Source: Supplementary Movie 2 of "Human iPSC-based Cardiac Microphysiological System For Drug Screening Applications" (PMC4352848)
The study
The authors build a small PDMS-on-glass microfluidic device to hold heart tissue made from human induced pluripotent stem cells (hiPSCs), and use it to test drugs.

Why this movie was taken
It documents the loading step. Beating hiPSC-derived cardiomyocytes (day 15-20 of differentiation) were dissociated into single cells, put in the inlet port at 4-5 million cells/mL and left 15 min to settle; negative pressure was then applied to the cell outlet and media ports with a syringe pump (10-20 µL/min). The device was coated with fibronectin. The view is a single greyscale panel, apparently transmitted light, with no fluorescent marker; no drug is mentioned. The device has a central cell chamber flanked by two media channels (30-40 µm wide), joined to it by arrays of 2 µm wide microchannels. A weir also belongs to the design, but is not labelled in the frames. No clock or scale bar is printed; frame interval and playback speed are not stated.

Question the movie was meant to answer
How do the cells enter the device during loading, and where do they go?

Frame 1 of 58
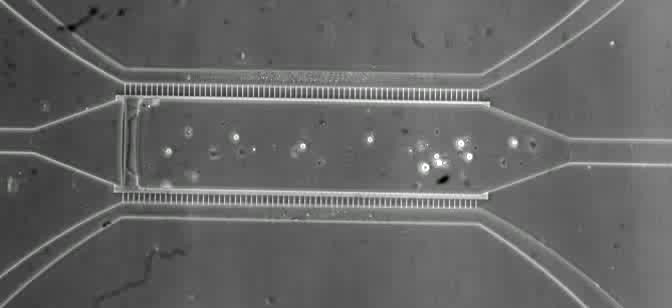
Human iPSC-derived cardiomyocytes are just starting to populate this chamber, and for now they are scattered single cells rather than tissue. About ten bright, refractile spheres and several fainter bodies lie in the central chamber, most densely toward one tapered end, and much of the floor is bare. The round shape fits cells that dissociation has stripped of cell-cell junctions and matrix attachments. The differing sharpness suggests they sit at different depths, some probably still suspended; a single frame cannot show who is moving, adhering or beating.

The chamber is flanked by two media channels, reached through rows of 2 µm microchannels. Dissociated cardiomyocytes are typically well over 10 µm across, so these gaps should pass fluid and solutes while holding cells back, rather like an endothelial barrier that feeds tissue while shielding it from shear. The bars across the end opposite the cell cluster are probably the weir, which would let fluid leave but retain cells.

Loading relies on suction at the outlet and media ports to carry cells in passively. The fibronectin coating can then engage their integrins, and crowding could let them rebuild the junctions needed for coordinated beating. The test is whether the cells enter, stay and pack together, and where.

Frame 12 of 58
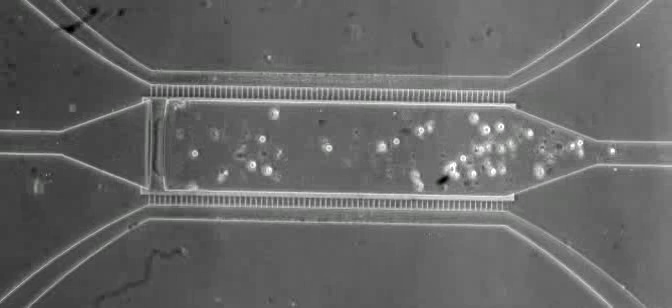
Cardiomyocytes are now being carried in through the narrow channel at the tapered end, so this is the inlet side. The bright cells rise from about ten to more than thirty, packing most densely just inside the entrance. After allowing for a shift of the whole device, a pair of cells and one cell close to the side wall travel lengthwise toward the suspected weir. This shared direction fits passive transport by suction-driven flow rather than crawling.

Other cells keep their positions as newcomers pass, including several spread along the chamber floor. They are probably held by early integrin contact with fibronectin, or lie in the slow fluid near the floor; their round shape shows no spreading yet. The entrance cluster probably forms because flow slows as the chamber widens and arrivals meet cells already stopped there.

No cells are visible in the media channels or beyond the weir, consistent with retention, but few have reached the weir to test it.

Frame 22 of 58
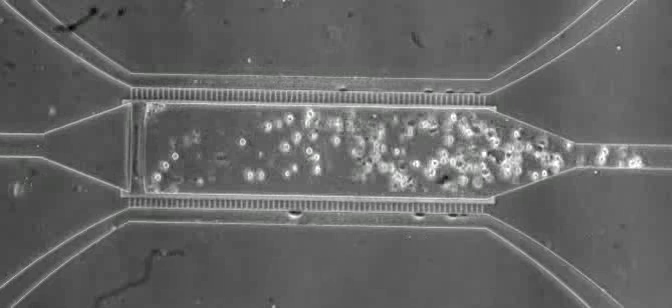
Suction is now crowding cardiomyocytes into the chamber, whose population has grown from about forty to roughly a hundred, though overlap makes this approximate. Cells arrive through the inlet channel in loose clusters as well as singly. They pile up in the taper and inlet half, where many overlap at different depths, suggesting more than one layer.

The front advances toward the weir, but that end stays sparse. One cell there holds its place relative to the weir while two that came up beside it move past and closer in. At least two others farther along the chamber also keep their places as neighbours are swept by. Most cells seen earlier have shifted, so widespread anchoring is unlikely, but a minority is probably attached. That is plausible this early: mouse iPSC-cardiomyocytes of similar differentiation age begin sticking to fibronectin within 5-10 minutes [PMC7792075].

Smooth, lens-shaped bodies have appeared at the outer mouths of both microchannel rows. They are probably bubbles drawn out by suction, though cells or blebs squeezed through cannot be excluded. No cells are evident beyond the weir.

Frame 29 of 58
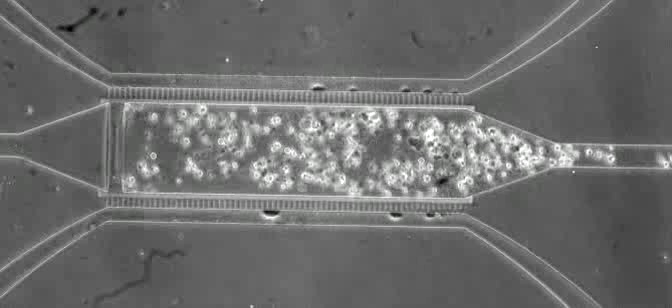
Cardiomyocytes now spread into the sparse half of the chamber, and by the end overlapping round cells crowd all but the last stretch before the weir. The interval holds only three different views, each repeated, so the stillness between changes is not a pause by the cells. The front creeps between the first two views and advances much farther in the third. Without the true time between views, this could be faster suction flow, a released inlet jam or simply a longer wait.

Neighbours still respond differently. A pair slides toward the weir while nearby single cells stay put, and one cell near the weir keeps its position even as the crowd arrives around it. Slow fluid near the floor becomes a weaker explanation, so a minority has probably attached to the fibronectin. Their round shape shows no spreading.

The lens-shaped bodies grow while fixed at the microchannel mouths, which favours bubbles fed by suction over escaped cells. No cells are visible in the media channels or past the weir, so retention now holds under a heavier load.

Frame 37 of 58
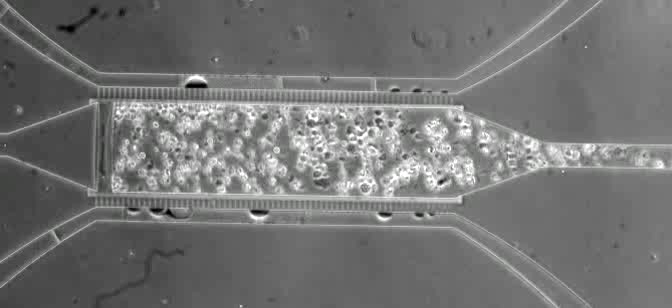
The cardiomyocyte suspension is now filling the chamber along its whole length. The crowd has moved up to the weir and round cells abut it, including a dense group along one side wall beside it. None are visible beyond the weir or in the media channels, so cells have now tested this barrier and it holds while fluid probably passes. The weir end fills while gaps open in the inlet half and taper, as expected if the crowd is carried forward, and more cells line the inlet channel behind them.

The single round cell near the weir is still in the same place, now surrounded by newcomers, and another farther along the chamber also remains. Holding still while the crowd is swept past them supports early attachment, although inert deposits of the same size cannot be excluded. Cells remain rounded, without visible spreading; the darker ones probably lie at another focal depth rather than having changed state.

Sharp menisci now span both media channels, which settles the lens-shaped bodies as probably gas rather than escaped cells. Suction probably drew this gas in, and lasting plugs could impair nutrient delivery.

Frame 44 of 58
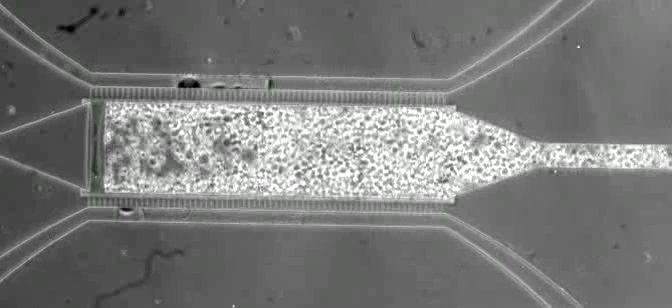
The cardiomyocytes have gone from a loose suspension to a tightly packed bed, probably several layers deep. They first crowd the inlet channel and gather along one side wall; in the next view the inlet half and taper are filled from wall to wall. These views are too far apart to follow single cells, and the still stretch between them is a repeated image, so the filling rate is unknown. Suction at the media ports probably draws fluid sideways through the microchannels, pressing cells against the walls.

Packing is less even near the weir, where darker, looser patches still take up about a fifth of the area while almost none remain in the inlet half. The bed is therefore not simply stacking back from the weir. Fluid lost sideways or jamming upstream may weaken delivery there. Still no cells are visible beyond the weir or in the media channels.

Most bubbles have cleared, so my concern about lasting gas plugs now looks weaker, although some gas remains near the weir end.

This crowding brings cells close enough to rebuild junctions, but no spreading, alignment or coordinated beating is evident; it is not yet demonstrably tissue.

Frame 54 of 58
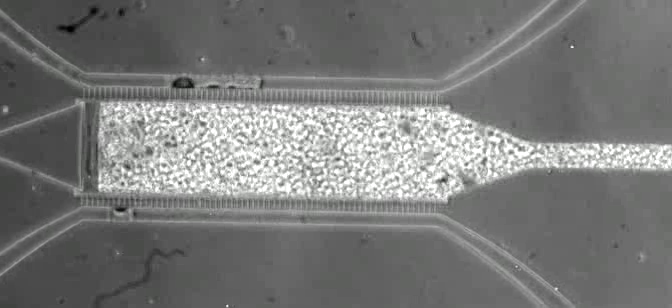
The cardiomyocyte bed is consolidating: cells fill the last loose spaces by the weir until the chamber is almost evenly packed. The dark, loose area near the weir falls from about 20% to 8%, 3% and then 1% over the four views in this interval. As it first shrinks, gaps open in the taper and inlet channel, so the bed seems to advance and leave its supply end thin. Fresh cells then refill both. Between the last two views the cells beside the weir largely keep their pattern while those in the taper and inlet channel do not, which suggests that the weir end is locking up first. By the end only small dark spots remain there, with small loose places at the taper's shoulders.

My suggestion that sideways fluid loss or jamming was starving the weir end now looks overstated: enough flow probably still crosses the bed to push cells forward. The coarser texture probably reflects overlapping layers or focus, not spreading.

No cells are evident beyond the weir. Gas remains fixed beside the microchannels, and the grainy patch next to it is probably droplets, though trapped debris or cells cannot be excluded. Contact is now close, but junctions and beating remain undemonstrated.

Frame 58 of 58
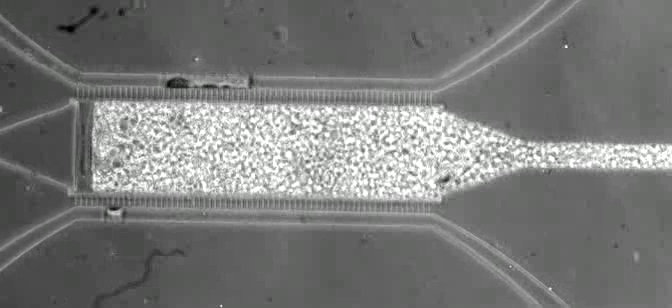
The cardiomyocyte bed has almost reached its limit, and the remaining change is mainly compaction and rearrangement. Only one new view follows: the dark gaps near the weir are fewer, the loose places at both shoulders of the taper have filled, and the inlet channel stays full. Through the middle of the bed the cell pattern no longer matches the earlier view, while beside the weir part of it does. This fits cells still slipping past one another upstream of a more settled end, so most are probably not firmly anchored, although a change of focus may add to the mismatch. One view cannot show whether the bed yielded suddenly or crept.

Throughout loading, cells came in through the inlet, filled the chamber and stopped at the weir; none are evident beyond it or clearly in the media channels. The gas beside the microchannels remains and could locally hinder exchange.

The chamber now holds a dense cell mass, but not yet demonstrable heart tissue. In cardiomyocyte cultures generally, spreading, junction assembly and synchronous beating take hours to days, and none is visible here.

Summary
The device turns a suspension of dissociated hiPSC-derived cardiomyocytes into a dense, probably multilayered mass by letting fluid leave while holding cells back. Times are frame numbers, since no clock is given; the 58 frames contain only 17 different views, each but the last held for several frames. At frame 1, about ten bright rounded cells lie in the chamber. By frames 12-22, suction carries more in through the inlet channel, and they crowd the taper and inlet half, reaching roughly a hundred. The front then advances, and by frame 37 cells abut the weir along a loosely filled chamber. By frame 44 they are packed nearly wall to wall, with looser patches over about a fifth of the area near the weir. By frames 54-58 these shrink to 1% or less, leaving an almost even bed with the inlet channel full behind it.

The cells remain rounded. Spreading, junctions and coordinated beating are not demonstrated, so this is packed tissue precursor rather than working heart muscle.

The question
The movie answers this mostly clearly. Cardiomyocytes enter through the narrow inlet channel (frames 5-22), travel down the chamber toward the weir and abut it by frame 37. The inlet half and taper then pack before the last loose spaces by the weir close (frames 44-58). Movement is probably passive: neighbours share a direction toward the weir, the cells stay round, and the protocol applies suction. No cells are evident beyond the weir or clearly in the media channels, so the barriers appear to retain them, although gas and grainy material hide part of one media channel. The fluid's path is inferred, not seen. The movie cannot give loading time, speed, exact cell number or viability. It cannot show whether filling is steady or comes in surges, because the pauses are repeated images.

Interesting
1. A few round cells, at least three, keep their places relative to the chamber from frame 1 to frame 26 while neighbours are swept past; one by the weir is still there at frame 37. They have probably attached to the fibronectin before filming or during loading. Mouse iPSC-cardiomyocytes of similar age attach to fibronectin within 5-10 minutes [PMC7792075]. Confidence is moderate, since inert deposits could look the same. An integrin-blocking antibody or an uncoated device, with a live-cell dye, would test it.

2. Cells arrive partly in loose clusters (frames 19-22). They may have kept or quickly rebuilt cadherin contacts after dissociation, or simply been crowded by the channel. I have low confidence in adhesion as the cause. Chelating calcium, labelling N-cadherin, or loading inert beads of similar size would separate these.

3. The bed beside the weir loosens last but seems to lock first: between frames 51 and 54 its pattern largely persists while the taper and inlet channel change. Focus and unknown timing limit this to low-to-moderate confidence. Continuous timed video with sparse labelled cells would show whether jamming spreads back from the weir, and viability dyes whether compression injures cells.

4. Gas forms at the microchannel mouths (frames 19-37), then mostly clears by frame 44, leaving some by frame 58. I am fairly sure it is gas; that it starves nearby cells is speculative. Dye perfusion, oxygen sensing and local viability maps, with degassed medium as a control, would test this.

